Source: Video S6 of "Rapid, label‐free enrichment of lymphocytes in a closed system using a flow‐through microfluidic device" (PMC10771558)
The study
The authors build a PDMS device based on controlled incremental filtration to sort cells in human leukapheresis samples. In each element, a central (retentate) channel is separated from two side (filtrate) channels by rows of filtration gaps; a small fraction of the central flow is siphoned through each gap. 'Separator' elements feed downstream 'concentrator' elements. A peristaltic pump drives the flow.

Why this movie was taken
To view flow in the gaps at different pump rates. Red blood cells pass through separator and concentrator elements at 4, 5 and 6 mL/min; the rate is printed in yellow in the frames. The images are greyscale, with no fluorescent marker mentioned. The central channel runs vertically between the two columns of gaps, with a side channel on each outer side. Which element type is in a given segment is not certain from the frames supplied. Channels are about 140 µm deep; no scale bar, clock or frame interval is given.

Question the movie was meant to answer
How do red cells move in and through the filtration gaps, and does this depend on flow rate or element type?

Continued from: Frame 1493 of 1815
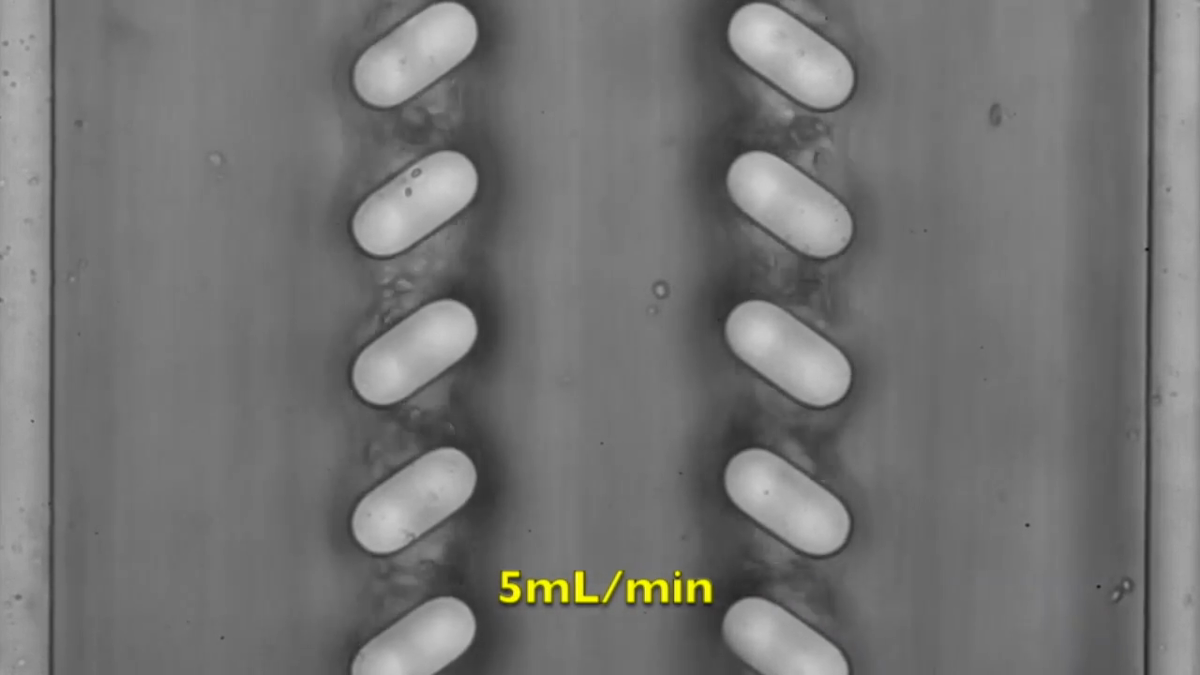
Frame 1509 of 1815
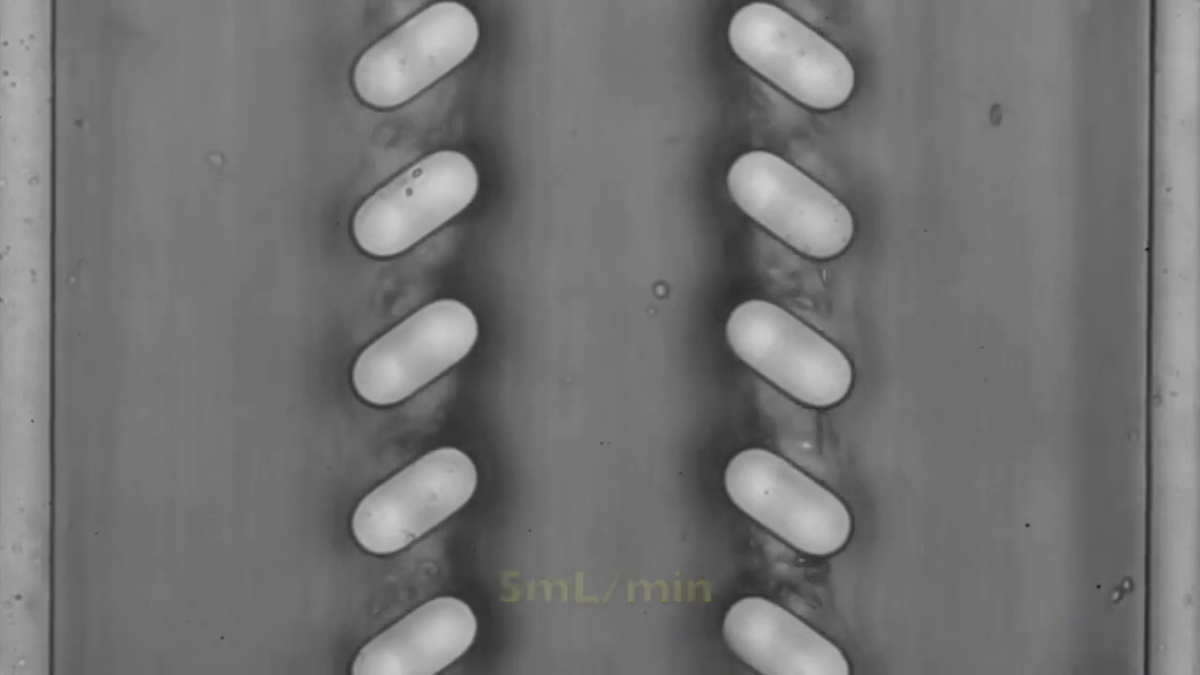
Red cells are still being exchanged quickly through the gaps as the 5 mL/min recording ends, with no sign of lodging. Each gap's cluster is replaced within three to five movie frames, so the cells either leave or change tilt and depth beyond recognition in that time. Without a frame interval, this cannot become a speed or be ranked against 4 mL/min.

In one gap, smeared dark material gives way to a bright fleck and a thin, upright line at the side-channel end. The line is probably a disc seen edge-on, or a cell drawn out by shear where gap fluid meets the side stream. Dark cells crowd beneath the next post's outer end.

I said the dark band along the posts' central-channel ends keeps its shape, but its depth and outline vary between samples. It therefore probably includes moving, crowded cells as well as any fixed shading. The fading label marks only an edit, not a flow change.

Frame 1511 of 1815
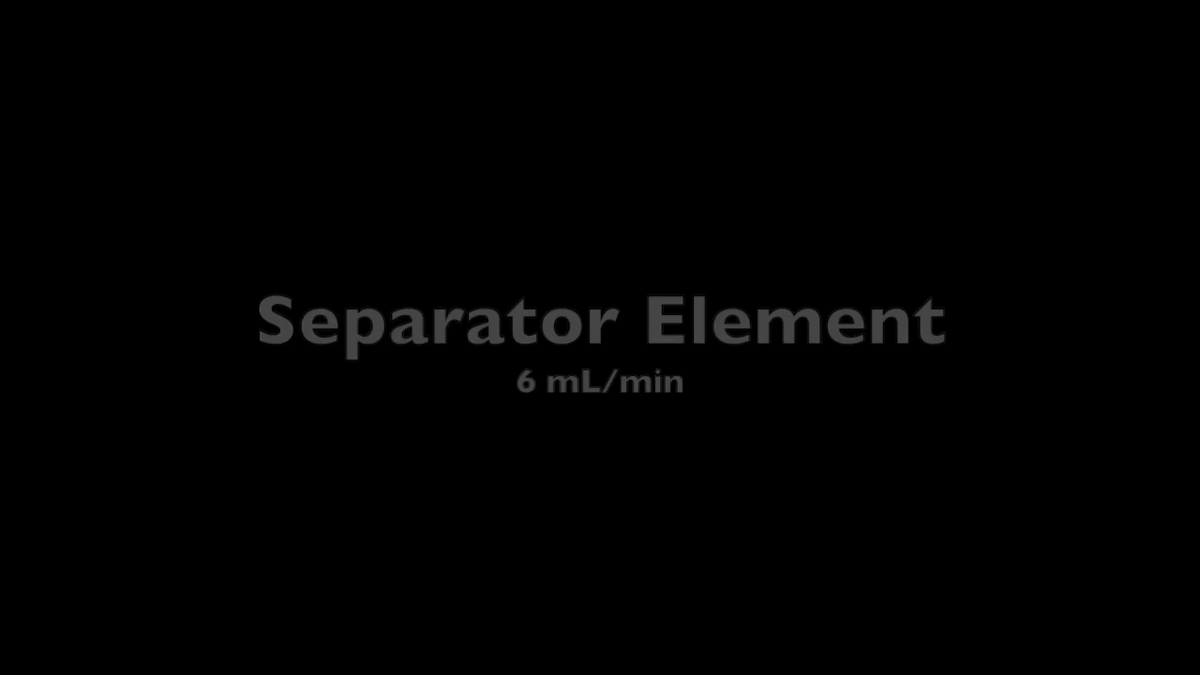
No red cells are in view now: the 5 mL/min recording has given way to a title for a separator element at 6 mL/min, so this interval shows no response of the cells. It does make the next comparison cleaner, because the 4, 5 and 6 mL/min recordings here are all titled as separator, with the rate stepped up in one element type.

The pump will be set 20% above the last rate. If siphoning stays laminar, red cells should enter the gaps in about the same proportion and turn over faster, with little change in where they slow down. If inertia matters, the slow zone where cells are resolved should shift, grow or shrink. Red cells are known from other work to stretch or align under stronger shear, but this small step may be too little to show above the varied outlines already seen. If pump rate deepened the dark band at 5 mL/min, the band should deepen again; if the feed was simply more concentrated, it need not.

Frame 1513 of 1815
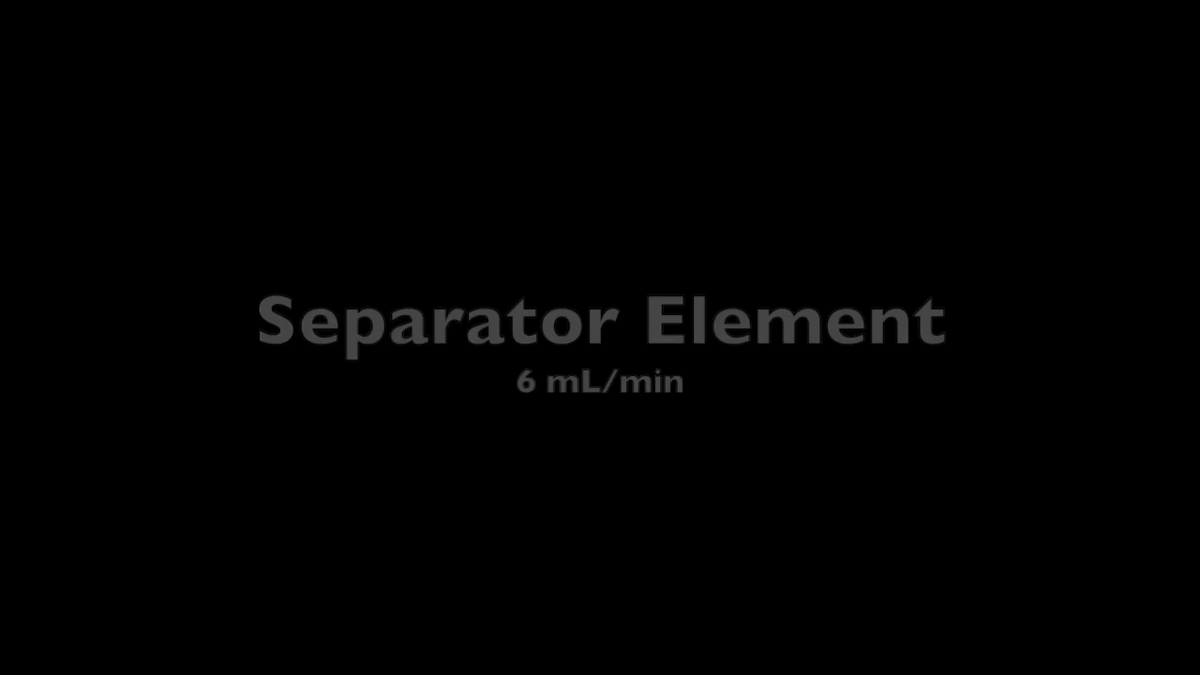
No red cells are in view over these two frames: the title for the separator element at 6 mL/min is still showing, unchanged. The interval therefore carries no information about how the cells respond to the higher rate, and the break between recordings is an edit, not a pause in flow.

The predictions for 6 mL/min remain untested. The most useful signs will be whether cells are still resolved mainly inside the gaps, whether those gaps stay free of build-up, and whether more of the cells there smear into streaks. More smearing would suggest faster gap flow, provided the exposure and focus are the same as at 5 mL/min, which is not stated.

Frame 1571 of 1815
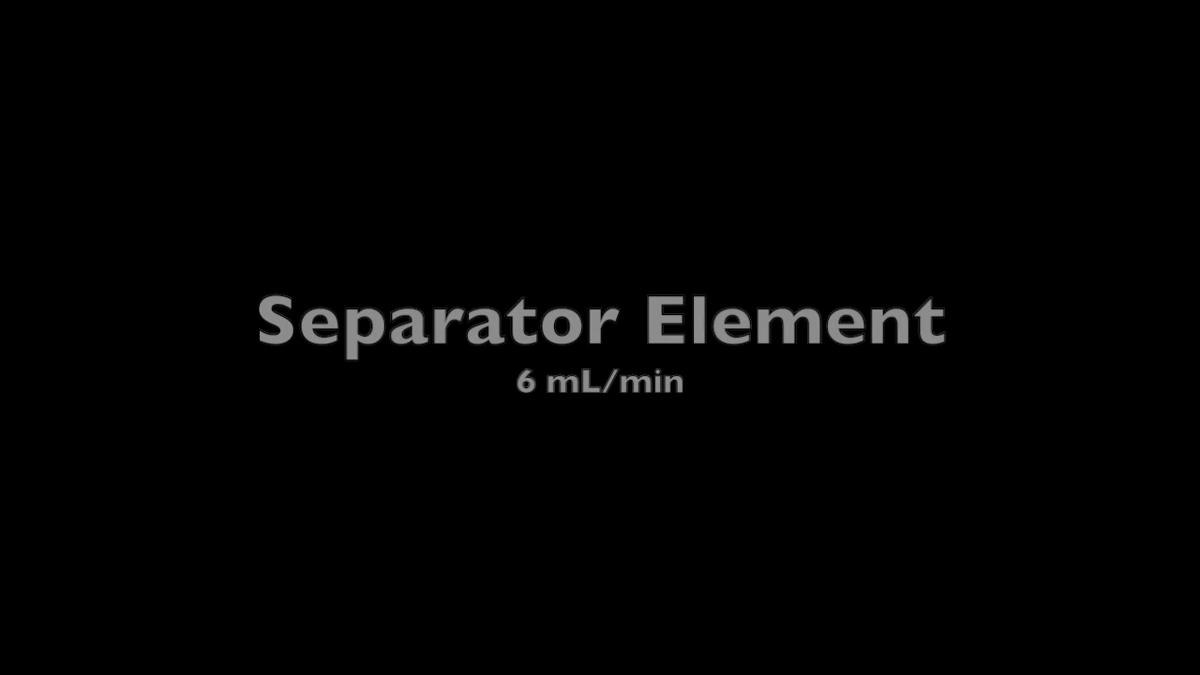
No red cells are in view: the separator title for 6 mL/min only brightens and begins to fade, so the interval shows no cell response and the predictions for this rate remain untested.

The movie's layout limits what can be learned next. Each title and recording takes about 300 frames, so the time left fits one more recording. Red cells in a concentrator were shown at 4, 5 and 6 mL/min before this series, and the separator at 4 and 5 mL/min, so the coming recording completes a set of two element types at three rates.

The coming frames can thus test whether pump rate changes how red cells occupy and leave separator gaps. They can also be set against the concentrator at the same rate, though the two were filmed at different sites.

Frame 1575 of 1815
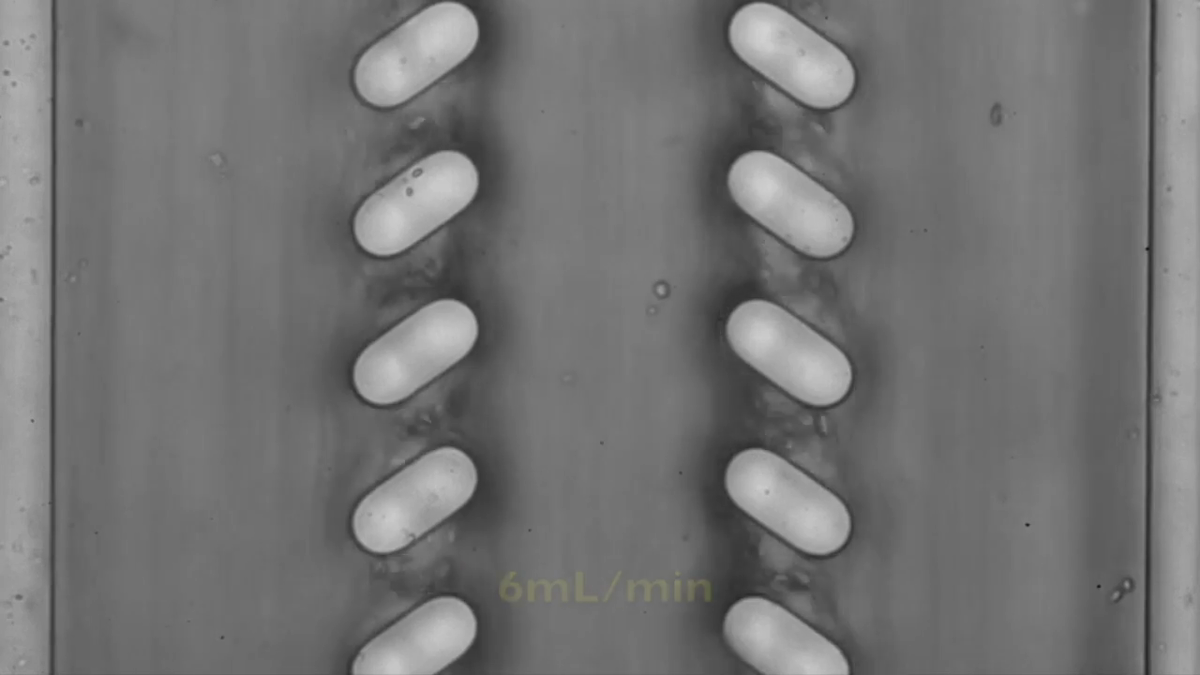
Red cells are flowing past the separator posts at 6 mL/min, and they still become resolvable almost only in the gaps while both open channels stay streaked. The gaps therefore probably remain the slow zone, against any large shift from inertia at this rate. The post with fixed spots and the ringed object with its companions, noted at 5 mL/min, are here again, so this is the same site, which makes the rates easier to compare.

Most gaps hold short bright flecks and small dark bodies amid smears, with few complete outlines; one narrow, upright cell sits at a side-channel end. More smearing could mean faster gap flow, but similar flecked states came and went at 5 mL/min, so one frame cannot show a rate effect. No gap looks packed. The dark band beside the central stream, like the open channels, is within about 2% of its level at 5 mL/min. The step seen between 4 and 5 mL/min has therefore not been repeated, which favours a change in the cell concentration of the feed over a steady effect of pump rate. Turnover and crossing at this rate are untested.

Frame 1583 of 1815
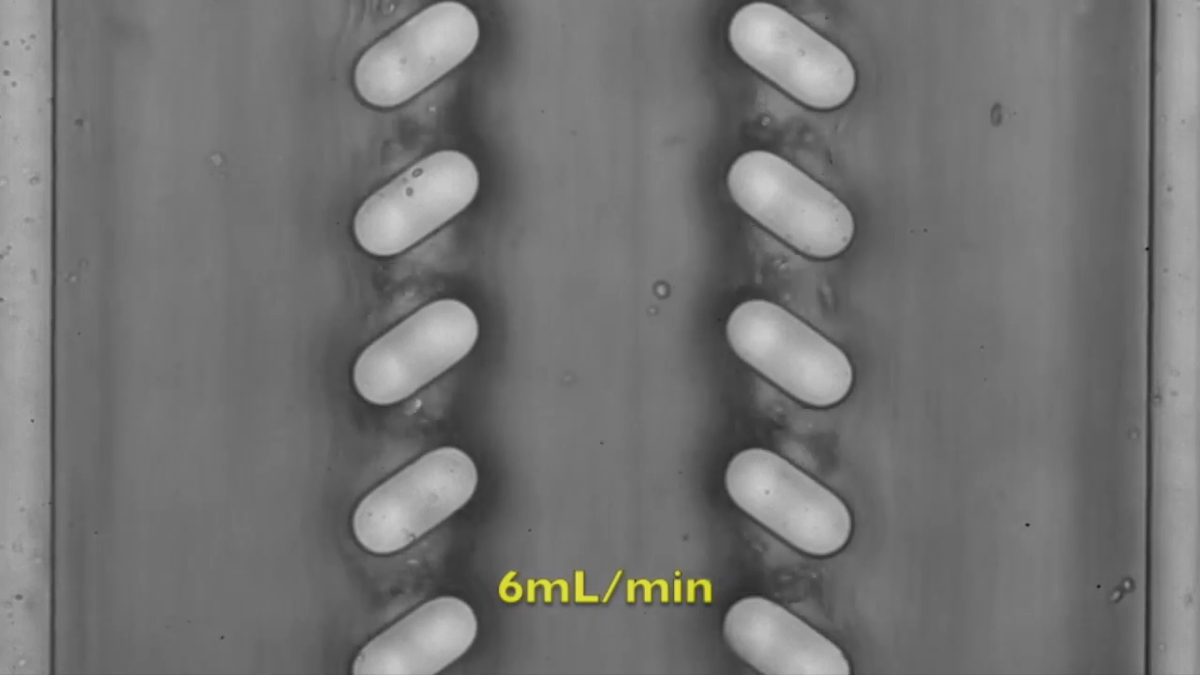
Red cells are being exchanged through the gaps at 6 mL/min as well: every gap takes on a new cluster within three to five movie frames, and none packs or clogs. That matches the replacement interval at 5 mL/min, but cells change beyond recognition between samples at both rates, so a modest speed-up would go unseen.

A rounded cell with a complete outline appears near the side-channel end of one gap, and several bright-edged cells appear in a gap of the opposite row. Three frames later both groups are gone, the second replaced by a dark, crowded cluster. The scarcity of full outlines in my last note was therefore a passing state, not evidence of faster gap flow.

The cells still look rounded, narrow or flecked, as tumbling discs would, with no consistent stretching. Neighbouring gaps change independently, which again favours local arrival or small eddies over pump pulses. Crossing into the side channels remains untracked.

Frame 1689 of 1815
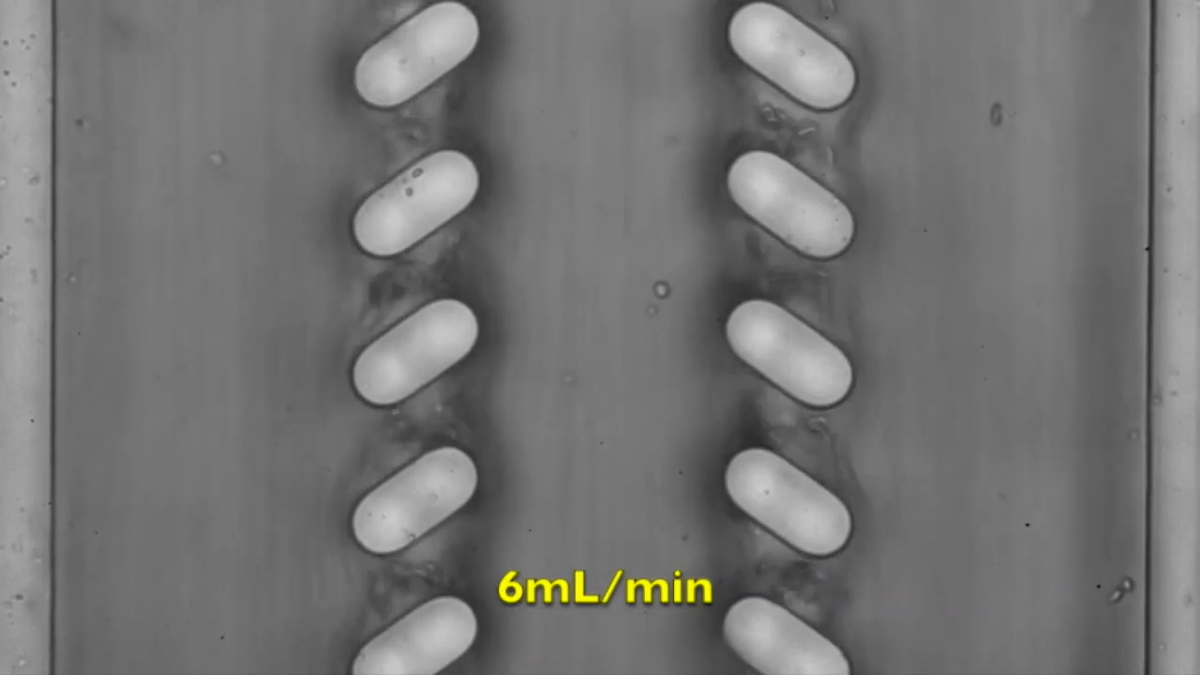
Red cells keep replacing one another in the gaps at 6 mL/min without build-up, so the separator still looks unclogged and statistically steady. The gap below the post with fixed spots passes from rounded bodies through smears to a bright-edged group, then dark, crowded cells. Fully outlined cells keep reappearing, now in the uppermost complete gap of the opposite row, so the gaps probably remain the slow zone.

In one sample, three of the four complete gaps in one row show bright-edged cells together, while the gap between them stays dark. This is best read as chance, because over the recording neighbouring gaps sharpen, smear and darken independently of one another. Without a pulse dampener, gaps of this device darken together with each pump stroke (the study's Video S2); no such shared rhythm is present here, so pulsation is not what drives the turnover.

Another thin, upright cell lies at a side-channel end, as at 5 mL/min. Its recurrence suggests that cells there turn edge-on or align with the side stream, but shows neither greater stretching at 6 mL/min nor completed crossing.

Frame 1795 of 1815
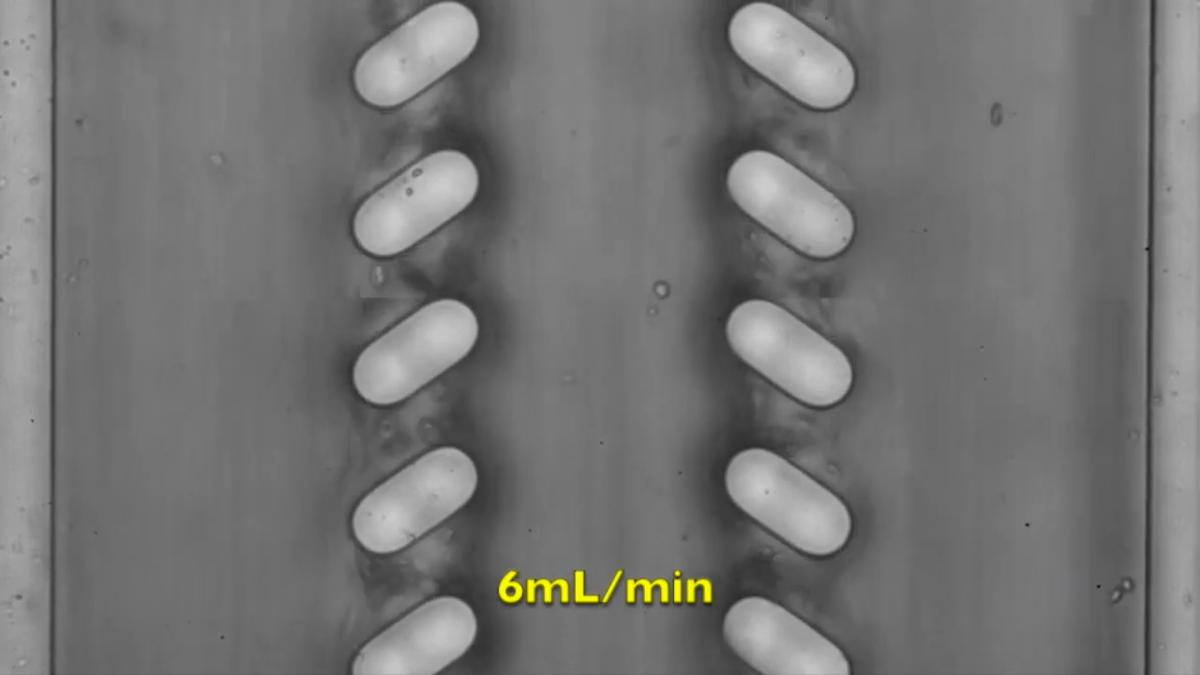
Red cells keep entering view and being replaced in the separator gaps at 6 mL/min, and no gap has packed or emptied as the recording nears its end. Below the post with fixed spots, dark, crowded cells give way to a loose row of bright-edged cells, then a curved cell near the post above, and finally a narrow, upright cell at the side-channel end with dark material at the gap mouth. The next gap now holds rounded cells with pale rims, probably discs seen nearly face-on, so not all cells there are stretched or aligned.

Upright cells have now recurred at side-channel ends, which strengthens the idea that discs often turn edge-on there, though compression blocks can mix successive images and blur cell identity.

Across the 5 and 6 mL/min recordings, cells resolve in the same places, with similar shapes and no build-up, so this step causes no visible change in gap behaviour. Small differences in speed, transfer into the side channels and element type remain untested.

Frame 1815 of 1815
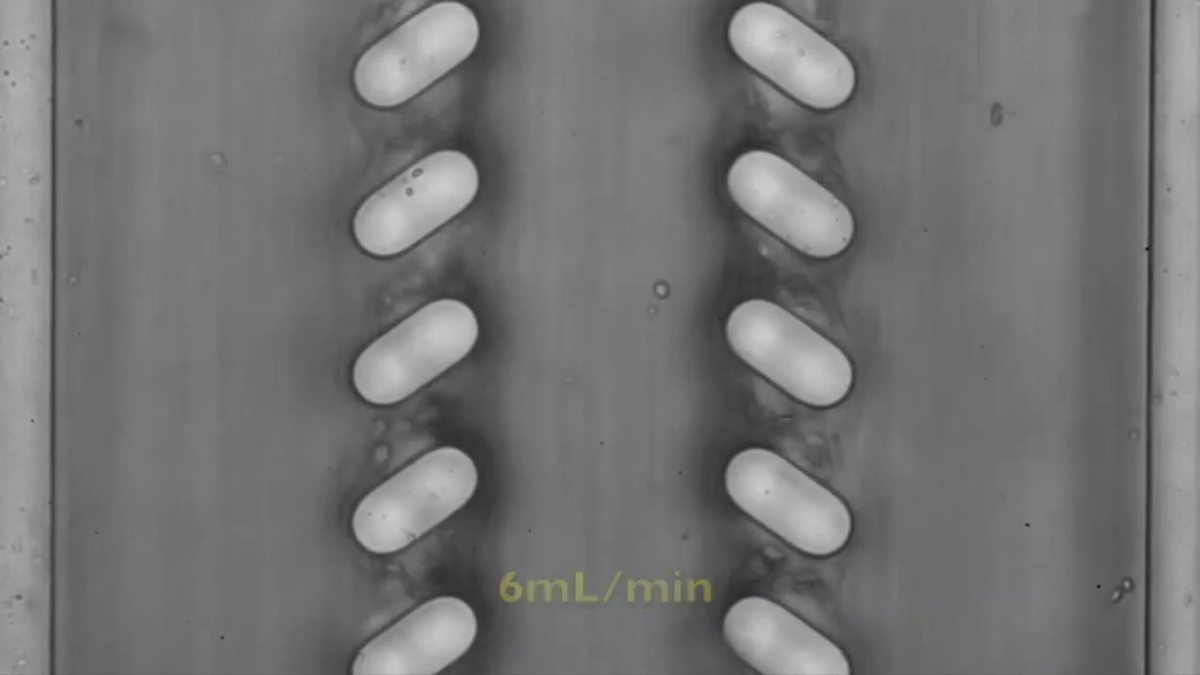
Red cells keep exchanging through the separator gaps at 6 mL/min until the recording ends, and no gap packs. In the gap two posts below the spotted one, the pale-rimmed cells give way to a dark, crowded cluster, then angular bright-edged cells, then smears, and finally two oval cells near the side-channel end. The next gap briefly holds several narrow cells lying nearly parallel, probably discs turned edge-on or aligned by local shear, but they are gone at the next sample.

Over the last two or three frames the cell layout in the gaps and the label's brightness barely change, although both were still changing just before. As at the end of the 4 mL/min segment, this is probably a held image, not arrested flow.

At all three rates, in concentrator and separator alike, red cells resolve mainly in the gaps and turn over without clogging, so this gap behaviour is robust to a modest rise in pump rate. What differs is the crowded layer beside the posts: it was darker and broader in the concentrator, and in the separator it deepened between 4 and 5 mL/min but not from 5 to 6. Cell speed and completed crossing remain unmeasured.

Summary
Controlled incremental filtration sorts cells by siphoning a thin layer of the central stream through each gap. Small red cells can leave in that layer, while larger leukocytes tend to stay central. The movie shows a titled concentrator at 4, 5 and 6 mL/min (frames 65–301, 369–601, 669–905), then a titled separator at the same rates (973–1209, 1273–1509, 1575–1815). Each element was filmed at one site throughout.

In every recording, cells in the open channels blurred into lengthwise streaks, whereas individual cells were resolved mainly in the gaps, where flow is probably slower. Gap clusters were replaced within about four frames, and no gap clogged. Unchanging frames near 1211 and the end were probably held images, not stopped flow.

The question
The movie answers this partly. Red cells appear in the gaps, change tilt or depth, and are replaced without lodging, at every rate and in both elements. Single cells could not be followed, so "through" is inferred: the side channels carry streaks of cells, and by design they are fed through the gaps.

Rate has little visible effect on this pattern. Fine detail in the gaps falls slightly as rate rises, in every gap of both elements, which could mean faster cells blurring more. After allowing for darker fluid, the separator's loss is only about 3%. In the concentrator post edges also softened, so focus may contribute.

Element type matters for the layer beside the posts: the dark band at their central-channel ends is broader and, at 4 mL/min, clearly darker in the concentrator (about 56% of central brightness, against 68% in the separator). That fits red cells building up in the retentate, as reported for related devices, where most follow the filtrate but some do not (PMC9376077).

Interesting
1. Separator fluid darkened between 4 and 5 mL/min: about 5% in the open channels and 13% in the band, with walls and posts unchanged. It did not deepen at 6 mL/min, and the concentrator band stayed level at all rates. I am confident of the step, and that the band is at least partly red cells. A more concentrated feed is likelier than a rate effect. Repeating the rates in random order, with measured haematocrit and a cell-free control, would decide.

2. Gaps alternate between distinct cells and smears independently of one another, with no shared rhythm, whereas concentrator gaps darken together without a pulse dampener (Video S2). Pulsation is therefore unlikely; small eddies, uneven arrival or focus could cause it. High-speed imaging at several depths would separate these.

3. Narrow, upright cells recur at the separator gaps' side-channel ends (1281, 1509, 1575, 1689, 1795). Discs may turn edge-on or stretch where gap and side flows meet. Confidence is low, because rounded cells also occur there. Tracking normal and chemically stiffened red cells at high speed would test stretching.

